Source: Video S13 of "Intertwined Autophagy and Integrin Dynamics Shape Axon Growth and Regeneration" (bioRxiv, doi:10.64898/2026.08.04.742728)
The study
The authors culture dorsal root ganglion explants from adult mice on laminin for three days, film vesicles in the distal axons and growth cones, and ask how autophagy and integrin adhesion receptors relate to axon growth and regrowth after cutting.

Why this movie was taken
It belongs to a set of four (S13–S16) comparing distal axons under control conditions, aggrecan (used to inactivate integrins), manganese (used to activate them), or both, with treatments applied for 3 hours before analysis. From the order of the set this is probably the untreated control, but no label confirms it. The mice express LC3B tagged with both RFP and EGFP. Autophagosomes carry both colours and look yellow; autolysosomes are acidic, which quenches EGFP, and look red only. Spinning disk confocal, 63× objective, one frame per second for 2 min. Single panel, merged green and red. The scale bar is unlabelled in the frames; the matching figure uses 10 µm. Which end is the axon tip is not marked.

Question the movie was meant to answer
How many autophagic vesicles of each type are in the distal axon, and do they move, in which direction and how far?

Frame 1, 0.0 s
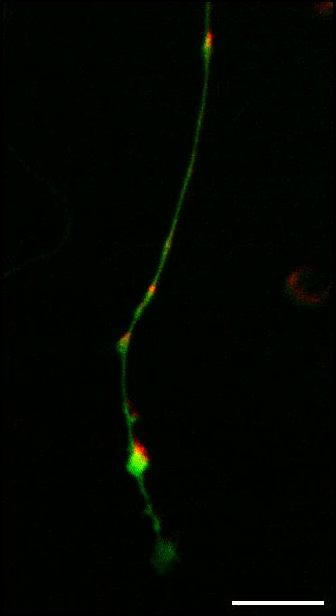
This is the distal part of a sensory axon, grown from an adult mouse dorsal root ganglion on laminin, which integrins in the axon membrane bind to give it grip. LC3B is spread through the cytosol until autophagy starts, when it is lipidated and anchored to the forming autophagosome. In other neurons, autophagosomes arise mainly near the axon tip, then dynein carries them along microtubules toward the cell body while lysosomes fuse with them and acidify them. The tandem tag reads out that step: EGFP is quenched by acid, RFP persists. The movie asks how many vesicles of each kind are here and how they travel, for comparison with axons whose integrins are inactivated or activated.

At this moment the axon carries a weak, continuous EGFP signal, probably unlipidated LC3B, with a few swellings where LC3B is concentrated. The largest lies just behind a faint terminal enlargement that is probably the growth cone, which would put the cell body beyond the opposite end. Both tags overlap in this swelling, consistent with autophagosomes, but it could hold several vesicles or just more cytoplasm. RFP sits offset the same way in most swellings, so channel misalignment could mimic RFP-only autolysosomes. Direction of transport cannot be judged yet.

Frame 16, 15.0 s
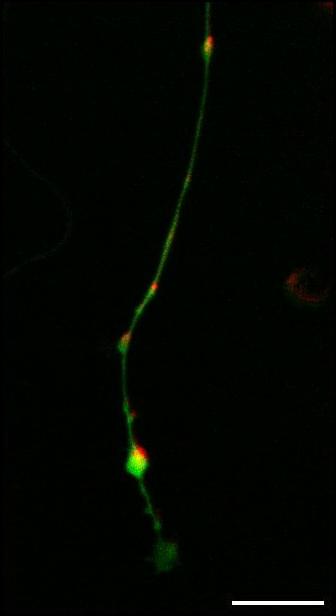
The axon's autophagic vesicles mostly stay in place over these 15 s, and the few that shift go less than the sustained dynein runs described in other neurons, where several micrometres would be expected in this time. The compact RFP-rich vesicle in the mid-shaft holds still, steps roughly 0.4 µm away from the presumed growth cone between 5 and 8 s, then stops (taking the bar as 10 µm). A fainter LC3B accumulation farther up the shaft creeps about 1 µm the same way, while a weak punctum beyond it seems to drift a similar distance tipward. Such opposing, halting shifts could reflect dynein and kinesin acting on different vesicles, but the dim ones are near the detection limit.

The large swelling and the one at the bend stay put, so they may be held cargo or simply wide varicosities. Their fixed RFP offset keeps channel misalignment possible. The presumed growth cone does not advance measurably.

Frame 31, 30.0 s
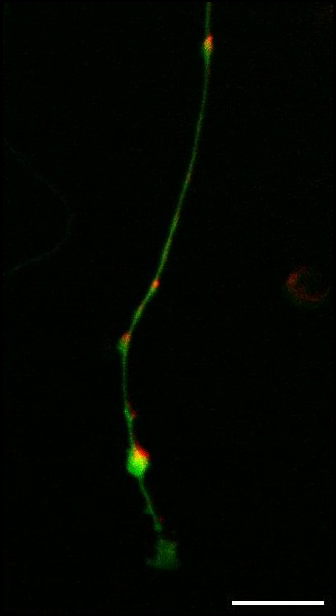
The axon continues to hold most of its autophagic cargo in place, with one clear reversal. The faint LC3B punctum high on the shaft edges tipward until 22 s, then moves about 1.3 µm back toward the presumed cell body by 26 s, roughly 0.4 µm/s, and turns tipward again. EGFP and RFP make the turn together, so one body probably carries both tags, as an autophagosome would, and opposing kinesin and dynein probably take turns on it.

The compact RFP-rich vesicle in the mid-shaft stays put until about 25 s, then creeps 0.2–0.3 µm further from the presumed growth cone. With its earlier step, that makes two short moves in the same direction separated by a pause. The swelling at the bend barely shifts, so this is probably not drift of the whole axon. Intermittent dynein pulling against a tether could explain it, though local flow of axoplasm could too.

The large swelling and the small RFP-rich spot just behind it remain parked, with no clear loss of EGFP to indicate acidification. The terminal enlargement changes from rounded to squarer without advancing, which fits a growth cone reshaping its edge while stalled.

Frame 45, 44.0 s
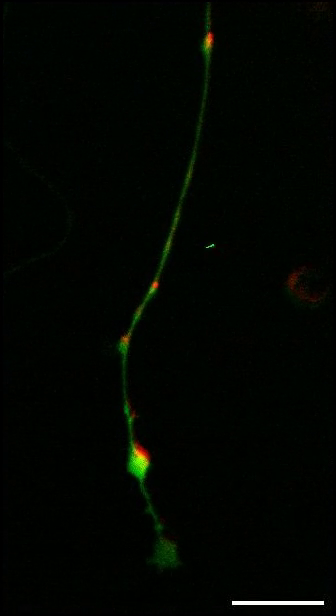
The axon still does not carry its autophagic cargo over any distance; what changes is local shuttling. Just behind the large swelling, a small LC3B accumulation shifts about 0.7 µm away from the presumed growth cone between 30 and 34 s, then stops, while the RFP-rich spot beside it stays put. The two are therefore separate structures. The parked spot, at a small side bulge of the shaft, has its own weak EGFP, displaced from its RFP in roughly the same way as elsewhere, so it need not be an acidified, RFP-only vesicle. The moving part could be an autophagosome on a short dynein run or just displaced cytoplasm.

The faint punctum high on the shaft goes about 0.9 µm tipward until 38 s, then about 1.4 µm back toward the presumed cell body by 44–45 s. It thus repeats its earlier there-and-back movement, as would fit alternating kinesin and dynein. The mid-shaft vesicle's creep does not continue, and the swelling farthest up the axon shifts only about 0.2 µm.

The large swelling goes from rounded to diamond-shaped, perhaps because tension along the shaft or shifting contents deform its membrane. The presumed growth cone reshapes its outline without advancing, consistent with edge remodelling but no net outgrowth.

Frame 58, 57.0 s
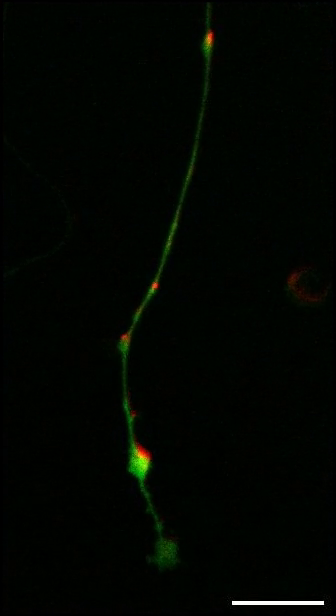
The axon's vesicles shuttle over short distances instead of travelling. The compact mid-shaft vesicle creeps about 0.5 µm toward the presumed growth cone by 50–55 s, then recovers most of that within about 2 s, while the swelling at the nearby bend hardly moves. The vesicle thus goes both ways, as would fit kinesin and dynein competing on one cargo, or elastic recoil against a tether. EGFP moves with it, offset from RFP much as it is in other structures. It is therefore probably an autophagosome, or an autolysosome not yet acid enough to quench EGFP.

In the swelling farthest up the axon, a spot separates from the rest by about 1.5–2 µm at 46 s and again at 53 s, then returns. EGFP follows the RFP each time, which favours a vesicle making brief excursions toward the presumed cell body over a change of focus in one channel.

The RFP-rich spot behind the large swelling stays parked. The LC3B patch near it edges tipward until about 50 s, where it is hard to tell from its surroundings, and then starts back, so its fading need not mean that LC3B disperses. The presumed growth cone still reshapes its edge without advancing.

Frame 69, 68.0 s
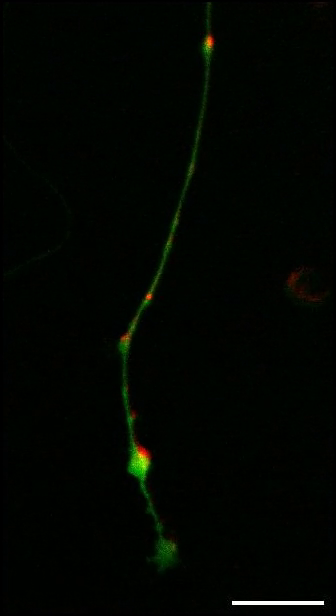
Three LC3B structures near the bend shift toward it within the same few seconds. The mid-shaft vesicle, which carries both tags, makes its largest move so far, about 1.4 µm toward the presumed growth cone. It waits until about 59 s, steps roughly 0.7 µm by 61 s, pauses, steps a similar distance by 64 s, then stalls short of the bend. Each step averages at least 0.3 µm/s, compatible with brief kinesin runs.

A fainter accumulation between this vesicle and the bend also moves tipward, about 1.8 µm between 58 and 68 s. On the other side, the LC3B patch near the parked RFP-rich spot goes about 1.7 µm the opposite way, toward the presumed cell body, between 56 and 64 s. The bend and the parked spot stay fixed, so the whole shaft did not slide, and opposite directions argue against one-way bulk flow. Separate motors on each cargo could explain this, but the shared timing also leaves room for a local contraction or flow of axoplasm toward the bend.

The large swelling stays parked. The presumed growth cone becomes more jagged without advancing, probably through actin-driven edge remodelling.

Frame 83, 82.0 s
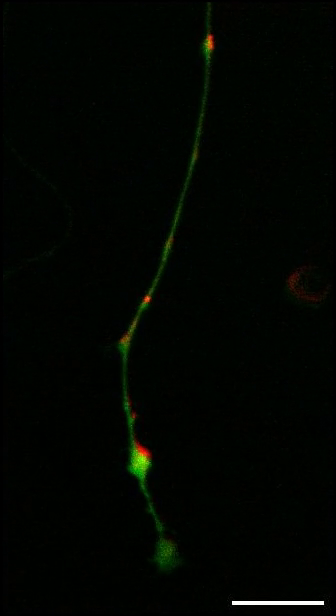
The axon's autophagic cargo keeps shuttling locally, and two vesicles reverse. The mid-shaft vesicle waits until 77 s, backs about 0.5 µm toward the presumed cell body by 80 s, then advances about 0.8 µm by 82 s. The bend hardly shifts, so the vesicle itself moves, probably through dynein and kinesin alternating control. EGFP still travels with its RFP, so it is not fully acidified.

The faint accumulation between the bend and the parked RFP-rich spot returns about 1.5 µm tipward, half of it between 72 and 74 s. Its earlier move toward the cell body was therefore not the start of sustained transport. The faint LC3B punctum higher up the shaft creeps about 1.3 µm toward the presumed cell body, averaging 0.1 µm/s, well below typical uninterrupted dynein runs.

In the uppermost swelling, a spot carrying both tags separates again at 73–76 s, this time tipward, so excursions there are not only toward the cell body. The large swelling stays parked and keeps its EGFP; the presumed growth cone loses its jagged edge without advancing.

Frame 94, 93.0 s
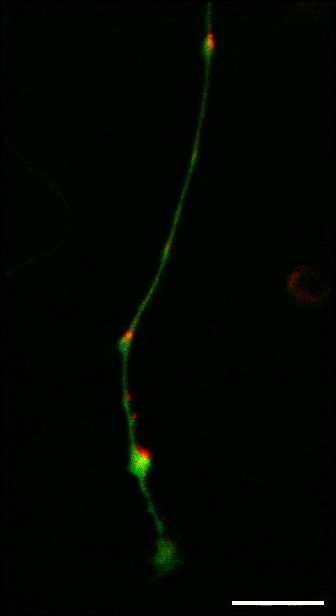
The axon now shows traffic in both directions. The mid-shaft vesicle makes the first sustained tipward run of the movie, about 4 µm toward the presumed growth cone. It moves at roughly 0.3 µm/s at first, peaks near 0.8 µm/s around 88–90 s, then stops on reaching the bend, which has not moved. The speed and direction fit kinesin winning control. Both tags travel together, so this is probably an autophagosome or one only partly acidified. In other neurons kinesin stays bound to autophagosomes but is normally inhibited while dynein carries them toward the soma (PMC10304398). At the bend its signal overlaps what was already there, so docking, fusion and simple crowding cannot be told apart.

A different vesicle leaves the large swelling at 84–85 s and heads toward the presumed cell body, the route expected of dynein. It passes the parked spot at about 90 s and by 93 s has gone about 5 µm, averaging 0.5–0.6 µm/s, with a hesitation at 91–93 s. It carries RFP with much less EGFP, relative to RFP, than the mid-shaft vesicle moving at the same time, so it is the best candidate yet for an autolysosome. The large swelling therefore does release acidified cargo, while the parked spot stays behind. The presumed growth cone does not clearly advance.

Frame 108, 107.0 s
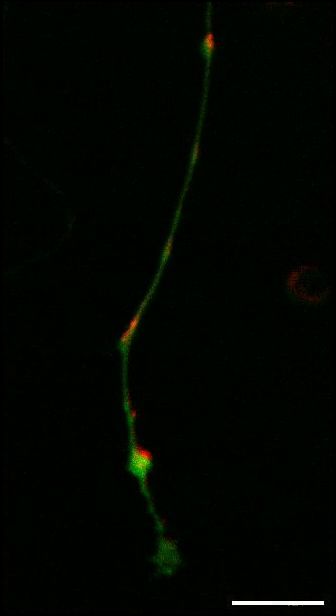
An RFP-rich vesicle, probably an autolysosome, keeps travelling toward the presumed cell body and reaches the bend. After pausing just beyond the parked spot until about 95 s, it covers 5–6 µm by 103–105 s, about 0.6 µm/s, as expected of dynein. RFP at the bend rises as it arrives while EGFP does not, which supports an acidified vesicle.

The vesicle that ran tipward to the bend stalls there for about 13 s. Two RFP spots resolve there, about 1 µm apart by 100–102 s, before the newcomer arrives, so an RFP-positive structure at the bend probably stayed separate from it, which argues against complete fusion. Between 105 and 107 s the spot nearer the presumed cell body moves about 1.2 µm that way, averaging 0.6 µm/s, and leaves weaker RFP behind. EGFP shifts with it at first, so it is probably the same vesicle reversing as dynein takes over. The turn comes just as the retrograde vesicle enters the bend. Contact between the two could have helped it, but the coincidence may be chance.

The large swelling keeps its parked contents, and the presumed growth cone puts out a thin protrusion and shifts its edge by no more than about half a micrometre.

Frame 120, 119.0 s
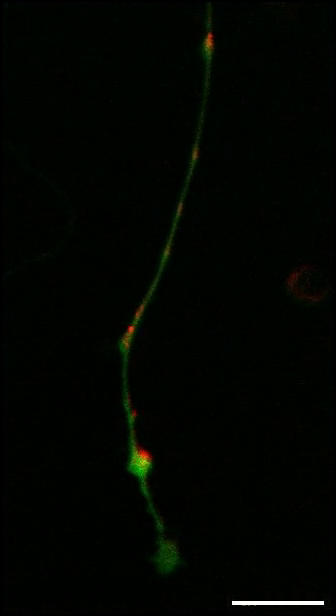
The axon completes a long retrograde run. An RFP-rich vesicle draws away from the cluster at the bend between 109 and 112 s, then speeds up to about 1.7 µm/s, crosses the next LC3B accumulation at 116 s and lies about 16 µm from the bend at 119 s. RFP at the bend falls by about the amount it gained at 103–105 s, so this is probably the vesicle that came from the large swelling, now about 27 µm from its start. Speed and direction fit dynein. Only weak EGFP goes with it, so it is probably an autolysosome.

Another small vesicle, with RFP but no detectable EGFP, travels tipward. It emerges past the uppermost swelling at 113 s and covers about 10 µm by 117 s, near 2.7 µm/s, a pace that suggests a fast kinesin. It stops at the next LC3B accumulation, where RFP brightens. It could be a lysosome or autolysosome sent toward the tip.

The bright spot's reversal at the bend does not continue: it waits until 113 s, then creeps 0.6–0.7 µm back tipward, while a weaker spot separates from it on the cell-body side by 117 s. The bend therefore held several vesicles with different motor balances. The parked spot and large swelling remain, and the presumed growth cone rounds up without advancing. Over two minutes most autophagic cargo was stationary or shuttled locally, with rare runs.

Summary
This distal sensory axon holds LC3B as a dim cytosolic pool and in vesicle-like accumulations. EGFP quenching marks acidified autolysosomes, and movement probably reflects dynein and kinesin pulling along microtubules. For the first 57 s, cargo parked or shuttled by up to one or two micrometres, often reversing. The mid-shaft vesicle, which carries both tags and so is probably an autophagosome or only partly acidified, moved about 1.4 µm tipward at 59–64 s, then ran about 4 µm tipward to the bend at 82–92 s. Meanwhile an RFP-rich vesicle with little EGFP, probably an autolysosome, left the large swelling at 84–85 s. It passed the parked spot at 90 s, paused, reached the bend at 103–105 s, left it at 109–112 s and by 119 s was about 27 µm nearer the presumed cell body. The mid-shaft vesicle backed about 1.2 µm at 105–107 s, then crept tipward. A small RFP-only vesicle ran tipward at 113–117 s. The large swelling stayed in place, and the presumed growth cone reshaped without sustained advance.

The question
Partly answered. RFP and EGFP are offset by roughly half a micrometre in the same direction everywhere, even in debris off the axon, so RFP at the edge of a swelling does not by itself show acidification. Allowing for this, two moving vesicles are good candidates for autolysosomes: one retrograde, one tipward. Both tags occur together in the mid-shaft vesicle, the bend, the parked spot, the uppermost swelling and about four faint shaft accumulations, but these may hold several vesicles or only cytoplasm, so autophagosomes cannot be counted reliably. Most cargo parked or shuttled by 0.3–2 µm. The longest run was about 27 µm toward the presumed cell body in 35 s, averaging 0.8 µm/s with pauses and reaching about 1.7 µm/s; its identity through the bend is probable, not certain. The tipward RFP-only vesicle covered about 10 µm at about 2.7 µm/s, and the mid-shaft vesicle ended about 5 µm tipward of its start. Distances assume a 10 µm bar and directions assume the tip. One axon cannot show any integrin effect.

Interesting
1. Tag state and direction may go together: the vesicle with little EGFP ran retrograde far, while the one keeping EGFP shuttled and ran tipward. Acidification could accompany commitment to dynein, but a second RFP-only vesicle ran tipward, so confidence is low. Test: align the channels with beads, add a lysosomal marker, track many vesicles and inhibit kinesin-1 or dynein.

2. The bend stopped a tipward vesicle for about 13 s, and that vesicle backed away just as the retrograde one entered. The bend could be a site of microtubule ends, crowding or contact between organelles, and the meeting may have triggered the reversal. RFP there rose on arrival and fell by a similar amount on departure, which argues against lasting fusion. Confidence is low, with one meeting seen. Test: image many bends with labelled microtubules at higher resolution.

3. The large swelling, parked behind a growth cone that did not advance, released an RFP-rich vesicle with little EGFP while keeping a strong EGFP pool. It may be a place where autophagosomes mature before leaving, or a stressed varicosity that merely holds mixed cargo. The release is clear; its meaning is uncertain. Test: use correlative electron microscopy, block acidification with bafilomycin, and compare advancing with stalled axons.

